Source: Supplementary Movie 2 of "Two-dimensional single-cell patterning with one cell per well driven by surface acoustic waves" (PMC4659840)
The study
The authors build a chip in which four sets of electrodes on a piezoelectric lithium niobate substrate send intersecting surface acoustic waves into a small liquid-filled chamber. They test how the resulting two-dimensional sound field acts on plastic particles, red blood cells and lymphocytes when its wavelength is of the same order as the cell size.

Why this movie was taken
It tests the device on living cells in a continuous flow. The cells are human lymphocytes from healthy donors' blood, sorted as CD4-positive and CFSE-labelled; this view looks like transmitted light, so colour is not a marker readout. The field is 126 MHz at 0.22 W, in a 280 × 280 µm chamber. The related figure gives a flow of 0.5 µl per min. One panel; no clock or scale bar is seen in the first and last frames, and frame interval and flow direction are not stated.

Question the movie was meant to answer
How do individual lymphocytes behave when flow carries them into the acoustic field: do they stop, where, and what happens when cells meet?

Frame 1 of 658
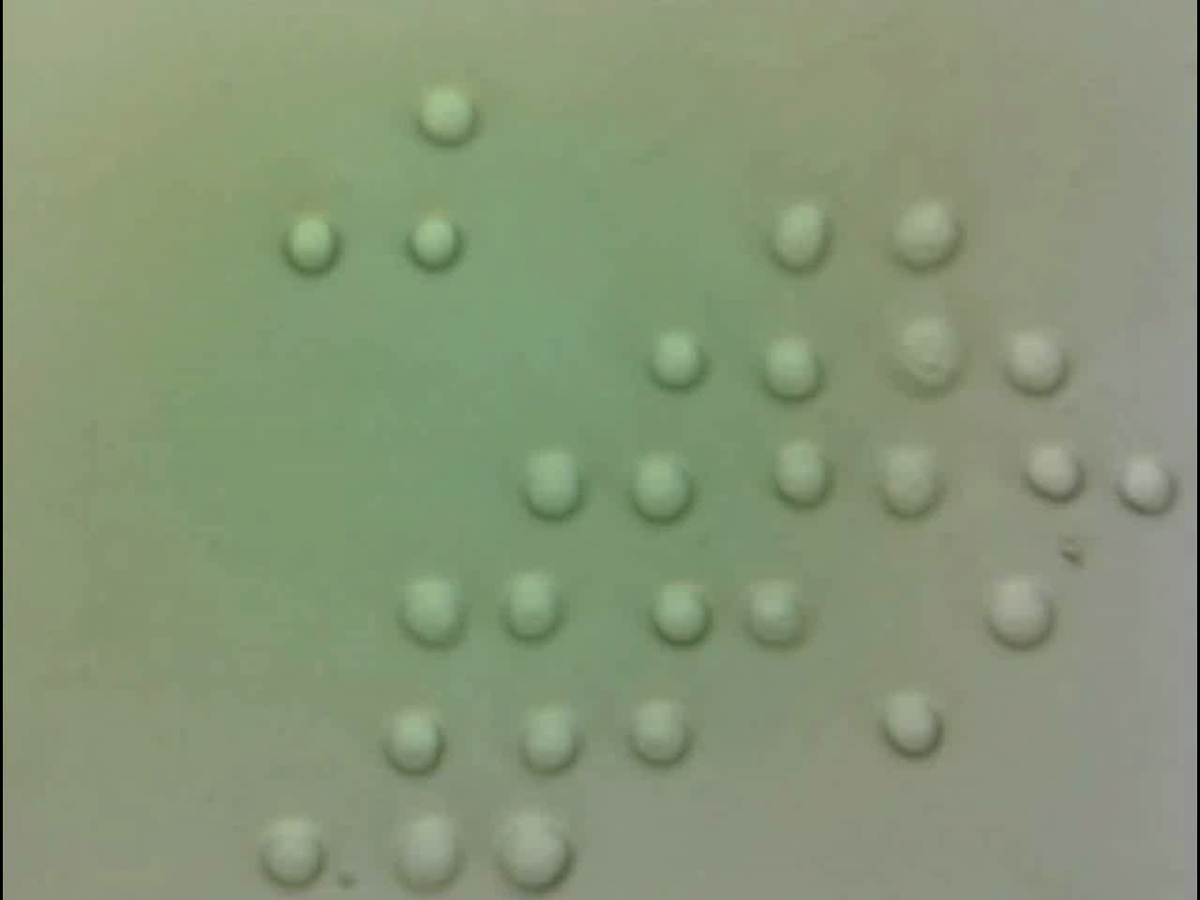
These are human CD4-positive T lymphocytes, the helper class that circulates in blood. Outside tissue, resting T cells are typically round, non-adherent and mostly nucleus, with a thin rim of cytoplasm, so in suspension they should simply drift with the fluid. Here, viscous drag from the flow competes with acoustic radiation force, which arises because a cell differs from its medium in density and compressibility and so scatters sound. Crossed waves can create a grid of force minima. At 126 MHz the surface wavelength should be about 30 µm, making the traps probably about 15 µm apart, only around twice a lymphocyte's diameter. The test is whether such a trap stops a moving cell, and whether it has room for a second.

The field already appears to be on: about 27 cells sit in rows and columns spaced roughly two cell diameters apart, mostly one per site, with many sites empty. Sedimented or freely drifting cells would not be expected to align this way, but a single frame cannot prove they are held against flow. Most cells are smooth and round, without visible blebs or spreading, though this does not establish viability. One cell in the upper part of the crowded side looks larger and textured; it may be a different cell state, or two overlapping cells.

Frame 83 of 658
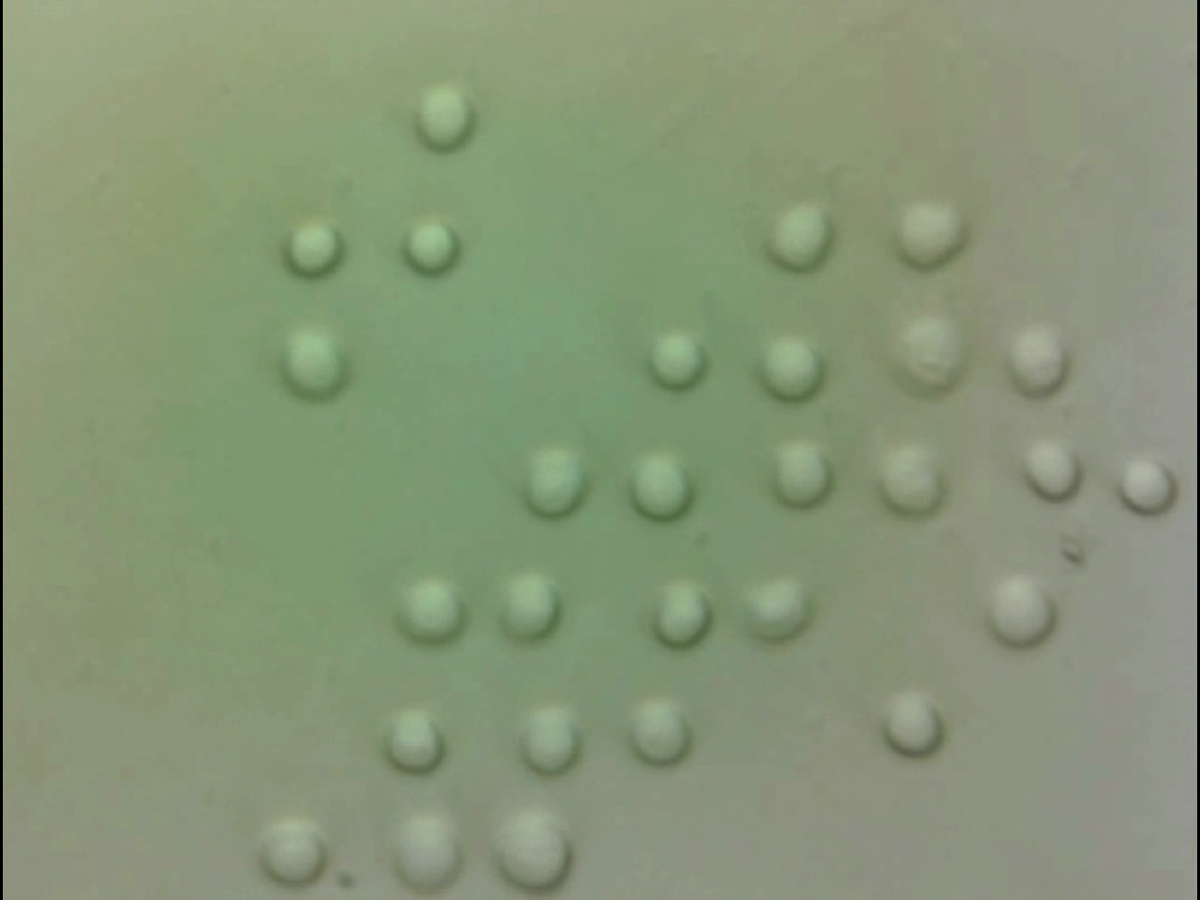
The acoustic lattice has just caught a passing T cell, and the approach can be followed. A newcomer comes in from the sparse side, appears at an empty site level with the third-lowest row, next lies one row up and one column across, and then stops at a previously empty site beside the isolated group of three, about one lattice spacing from its nearest neighbour. It stays there for the rest of the interval. Each pause falls close to a lattice position, as expected if successive force minima slow the cell until radiation force beats drag. Chance adhesion to the floor could also stop a cell, but would not favour a spot in line with the lattice.

The 27 earlier cells all keep their sites while this delivery occurs, strengthening the case that they are held against flow. One small cell diagonally next to the newcomer shifts by roughly a fifth of its diameter just after the capture, then settles. It had drifted by a similar amount the other way earlier, with no newcomer in view, so a nudge is only one explanation; either way, its yielding suggests a trapped rather than firmly attached cell. The newcomer touches no other cell, so whether a site admits a second cell remains untested.

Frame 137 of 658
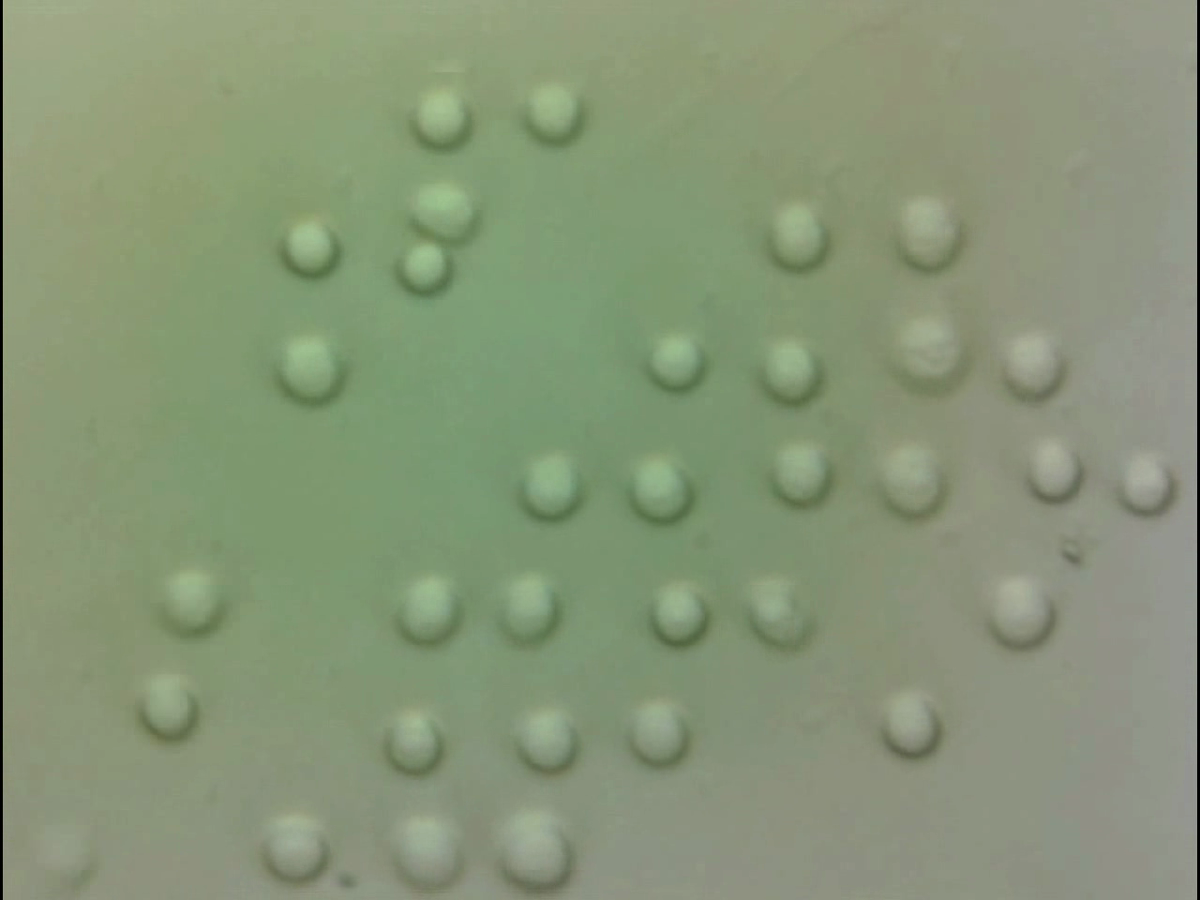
The lattice is now receiving several T cells, and one trap holds two at once. A newcomer steps up from the sparse side and then sideways along the middle row, and rests for some time alone at the end of that row. A blurred second cell arrives beside it, and just afterwards a cell lands against the small resident of the isolated group, which gives way by under half its diameter. The row-end cell then looks softer, so the newcomer may have taken its place and pushed it onward.

The first touching pair is brief. Its partner apparently moves up against the topmost cell, and two cells end side by side in the topmost row. As this happens the row-end cell leaves its trap, and a new partner presses on the small resident, so the pair at the end is probably a second one. This answers the open question: a site can hold two cells, at least briefly, and the pairing need not involve receptor-mediated adhesion.

So the cell that left the row end was not lost; it was probably recaptured against the next resident. Three more cells appear at the sparse edge, one faint and probably out of focus, bringing the total to 33. Nearly all other residents stay put; one in the crowded rows tilts in place, suggesting it is suspended rather than stuck down.

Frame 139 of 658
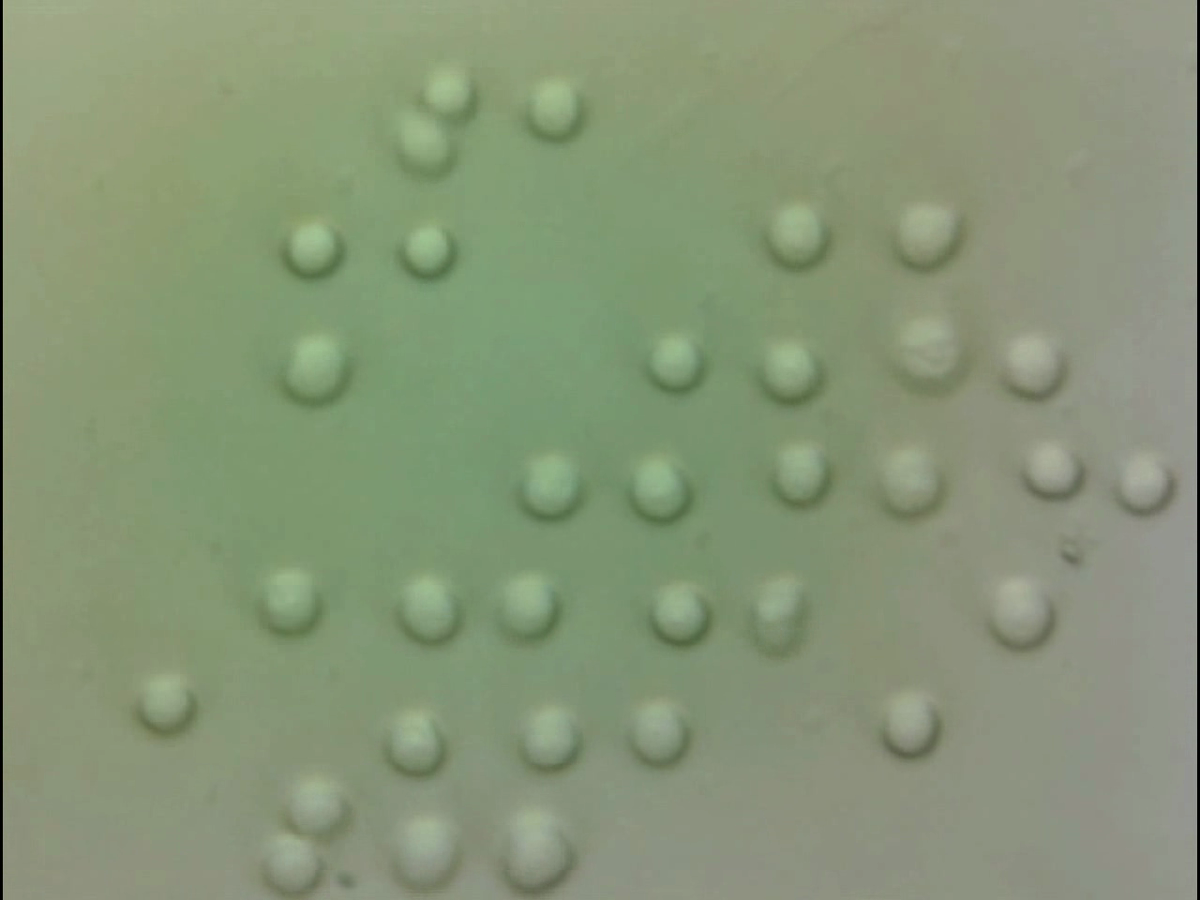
Second T cells in occupied traps now look like temporary lodgers. The pair in the isolated group has split: the small resident springs back to the middle of its site, while its larger partner is gone. A new touching pair straddles the next site up, so the partner probably hopped one lattice step and displaced that resident. Crowding would favour this, since two cells cannot both sit at the force minimum and the outer one is held less securely against drag. The recoil is good evidence of a restoring force rather than adhesion.

A cell at the sparse edge also advances about one site along its row. Near the bottom edge, another pair forms as the faint cell vanishes, possibly the same cell coming into focus. The total stays at 33, favouring rearrangement over new arrivals, although the transits themselves are not seen and the cells carry no identity marks. The textured, elongated cell in the crowded rows turns upright without leaving its trap, so the trap limits its position more than its orientation.

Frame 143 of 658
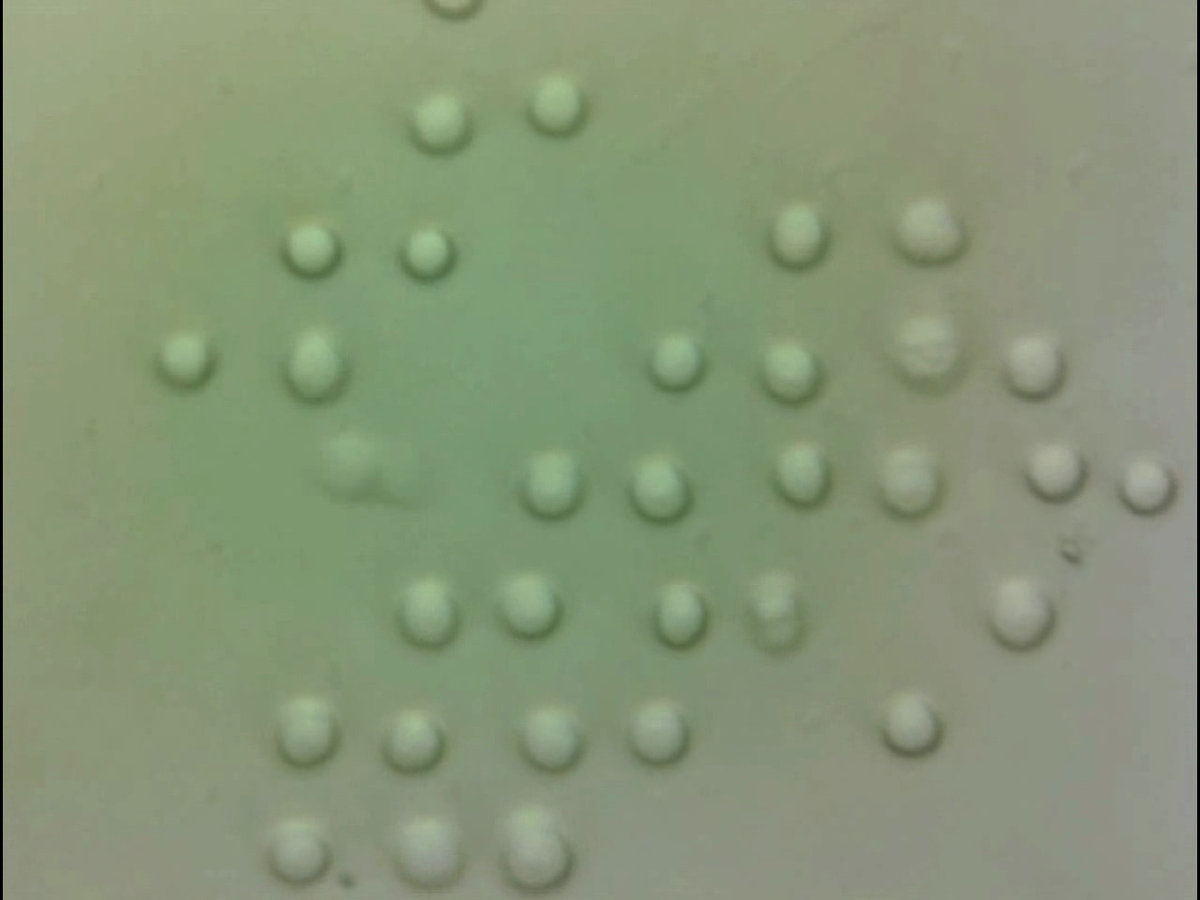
The crowded traps are shedding their second T cell, now at both shared sites, and each expelled cell goes no farther than the next trap. At the topmost pair, one cell reappears a lattice step on, at the very edge of the view, while the cell left behind settles back to the centre. The lowest pair splits the same way: the outer cell joins the end of the row above and stays, and its partner recentres. Both hops are complete by the next frame, then the cells rest, as expected if drag briefly beats a weakened hold and the next force minimum recaptures the cell.

Two lone cells at the sparse edge also leave their sites. One probably ends beside the isolated group; the other seems to be the faint, smeared cell still in transit. All the moves run from the lowest row toward the topmost cells, which is probably the flow direction. The count stays at 33, and the inner rows hold. The elongated cell swings sideways and back within its trap.

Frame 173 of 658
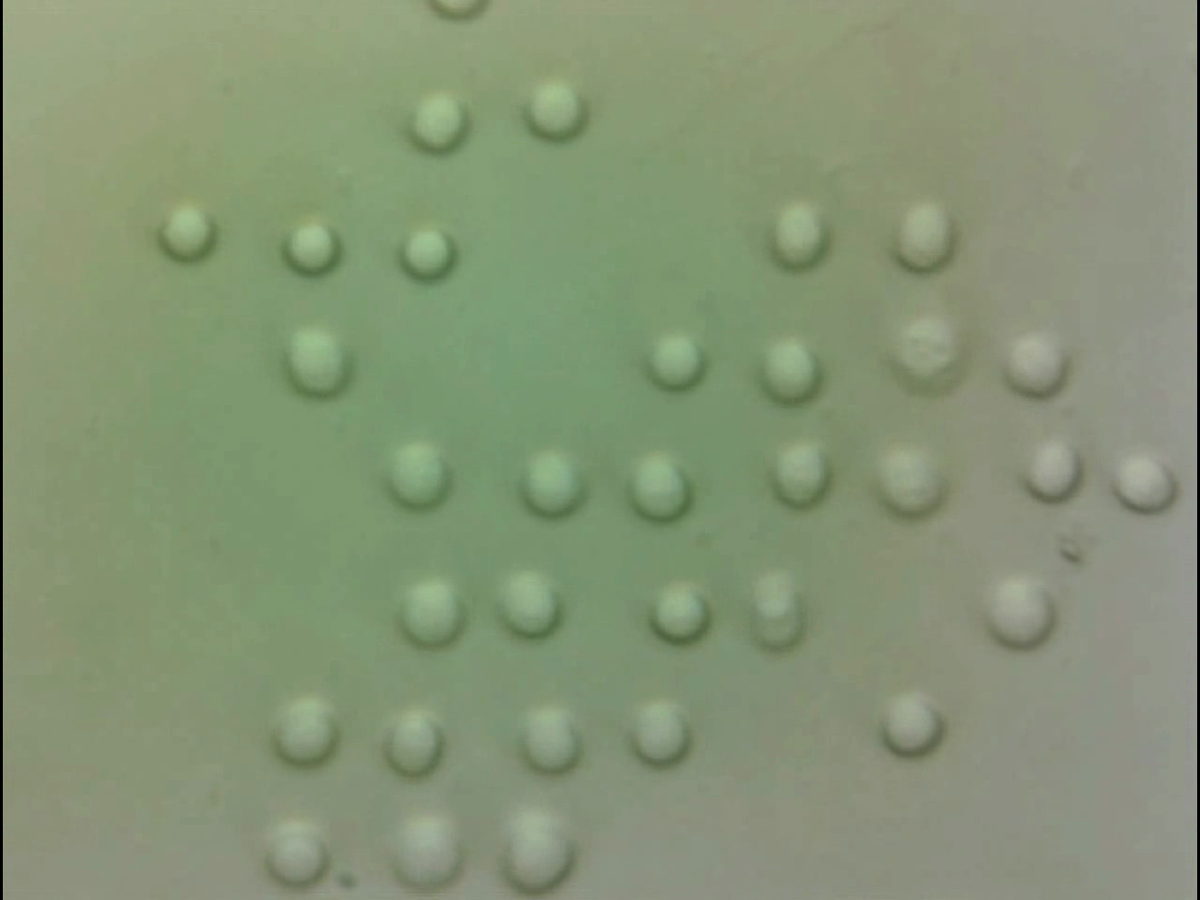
The lattice has settled again, and the last two moving T cells are each held alone in a trap. The faint, smeared cell reappears sharp and round at an empty site at the end of a crowded row, to one side of where its smear lay. This supports the reading that it was in transit, and the sideways shift suggests the trap drew it in rather than letting it follow the flow alone. A lone cell at the sparse edge also advances one lattice step and stops in line with the isolated cells, again toward the topmost cells.

Both moves finish early, then all 33 cells keep their sites with no clear touching pair. Steady drag is therefore insufficient to dislodge single cells, so the preceding burst of hops probably reflected crowding or a brief disturbance in flow or field. The elongated cell keeps tilting and rocking within its site, perhaps through acoustic torque or local streaming, confirming that it is confined but not anchored.

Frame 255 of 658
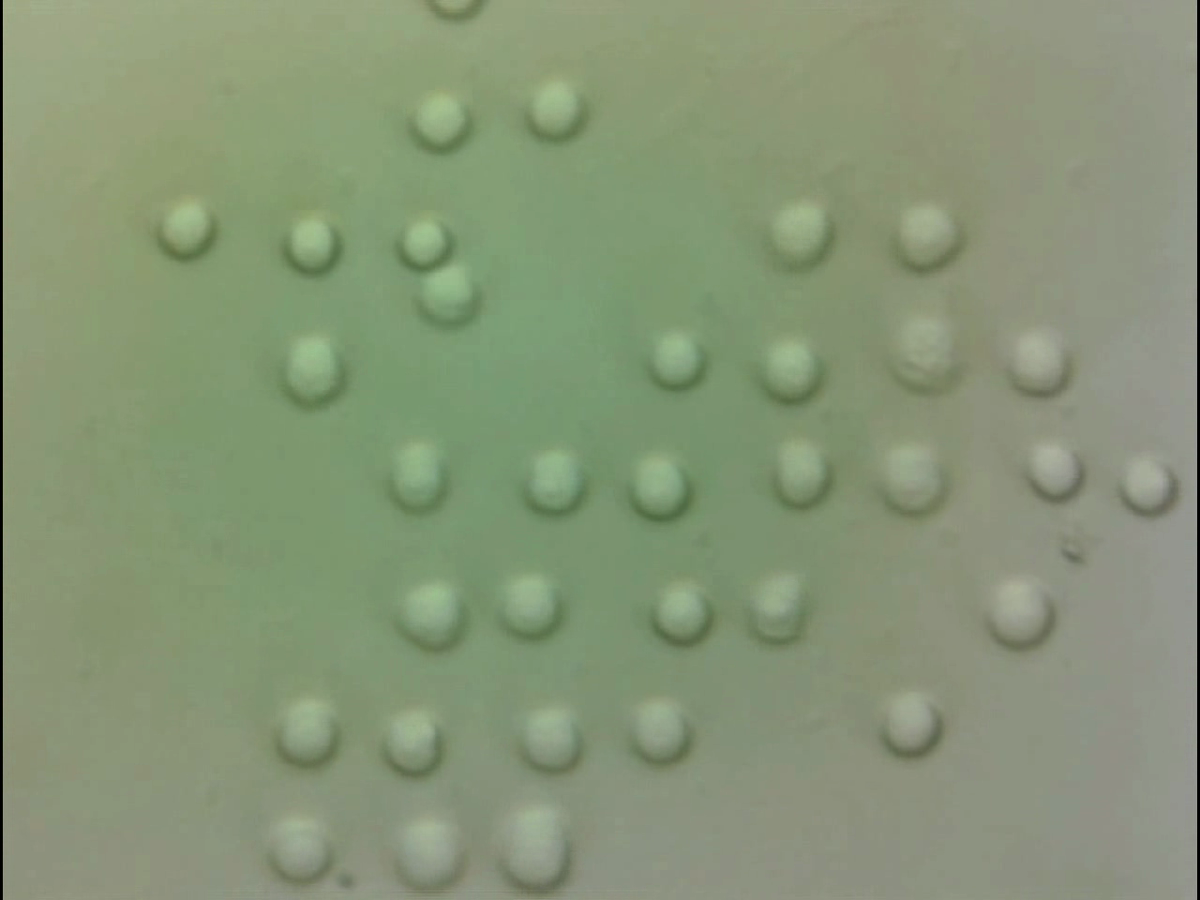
The lattice captures another T cell, then loses it, and again leaves two cells sharing one trap. Partway through, a blurred newcomer comes up the sparse side and settles alone, without touching another cell, at an empty site at the end of the third-lowest row. It stays for a while, then leaves shortly before the interval ends. It is next seen faintly between rows, then at an empty site beside the end cell of the middle row, and finally against the small resident of the isolated group. The total rises only from 33 to 34, which fits one cell making the whole trip, two to three lattice steps toward the topmost cells and one to the side.

The resident yields by about a fifth of its diameter, so the pair straddles the site, with the newcomer on the presumed upstream side. The cell slowed at an empty trap but stopped against an occupied one; contact or sound scattered by the resident may have helped arrest it.

The loss of a lone cell from its trap qualifies my earlier view: crowding is not required for escape, and some sites probably hold weakly. The other cells stay put, and the elongated one keeps rocking.

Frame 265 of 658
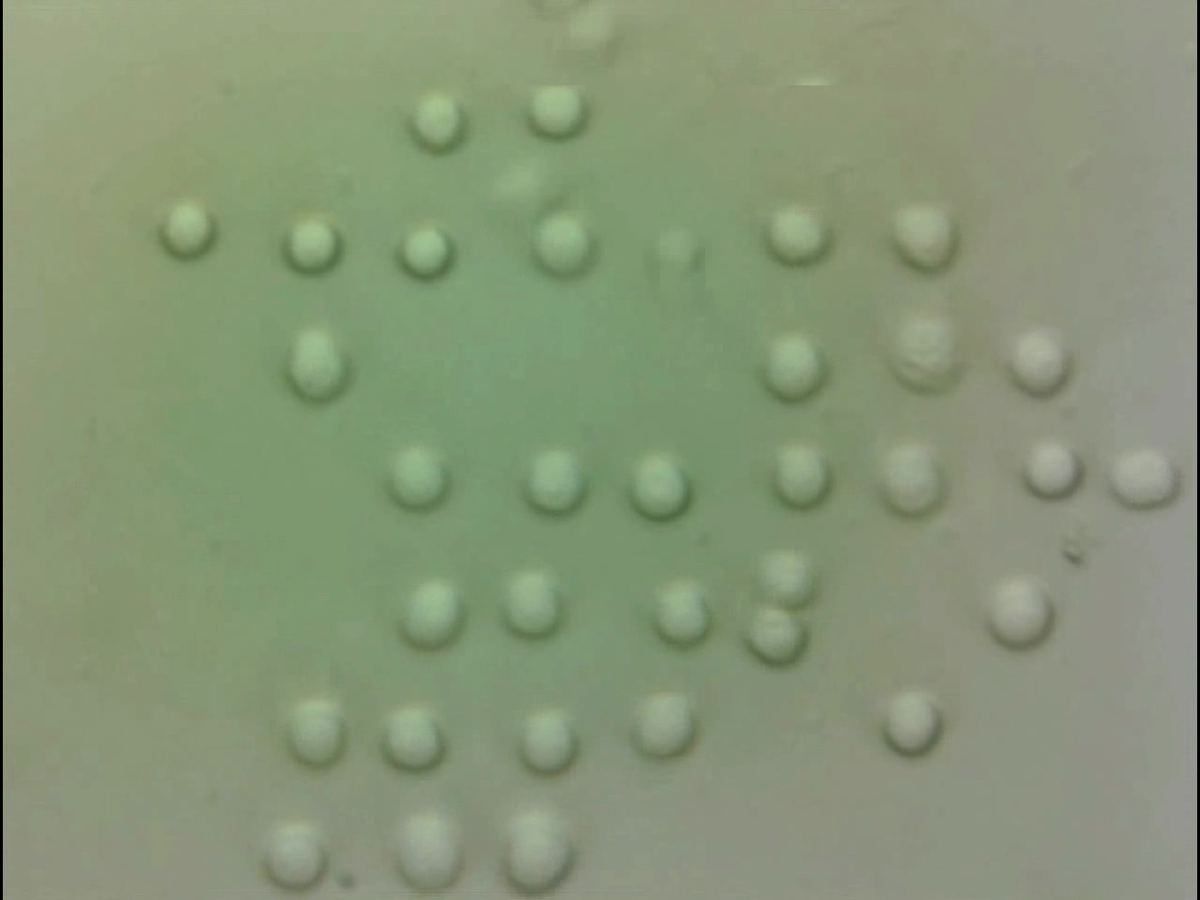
A T cell now appears to be handed from trap to trap, stopping mostly against occupied ones. A blurred newcomer beside the lowest row next touches a resident one row up, then pushes along that row, shifting the following residents in turn; each recentres, and a touching pair forms farther along, one row higher. This is probably one cell: drag beats its off-centre hold after each stop, and residents spring back. The pair in the isolated group splits too, its larger partner settling alone at the adjacent empty site.

These moves run diagonally, so my earlier flow direction needs a sideways component. Blurred cells also cross without visibly stopping, probably at a height where trapping is weaker. One lone cell loses its site as a faint cell appears one step toward the topmost cells, possibly the same cell leaving, and the cell at the far edge of the view beyond the topmost row is gone.

The newest pair forms where the elongated, rocking cell had sat alone, most simply because the newcomer has joined it. That resident had a dense body with a paler lobe on one side, which is what made it look elongated. Most others hold.

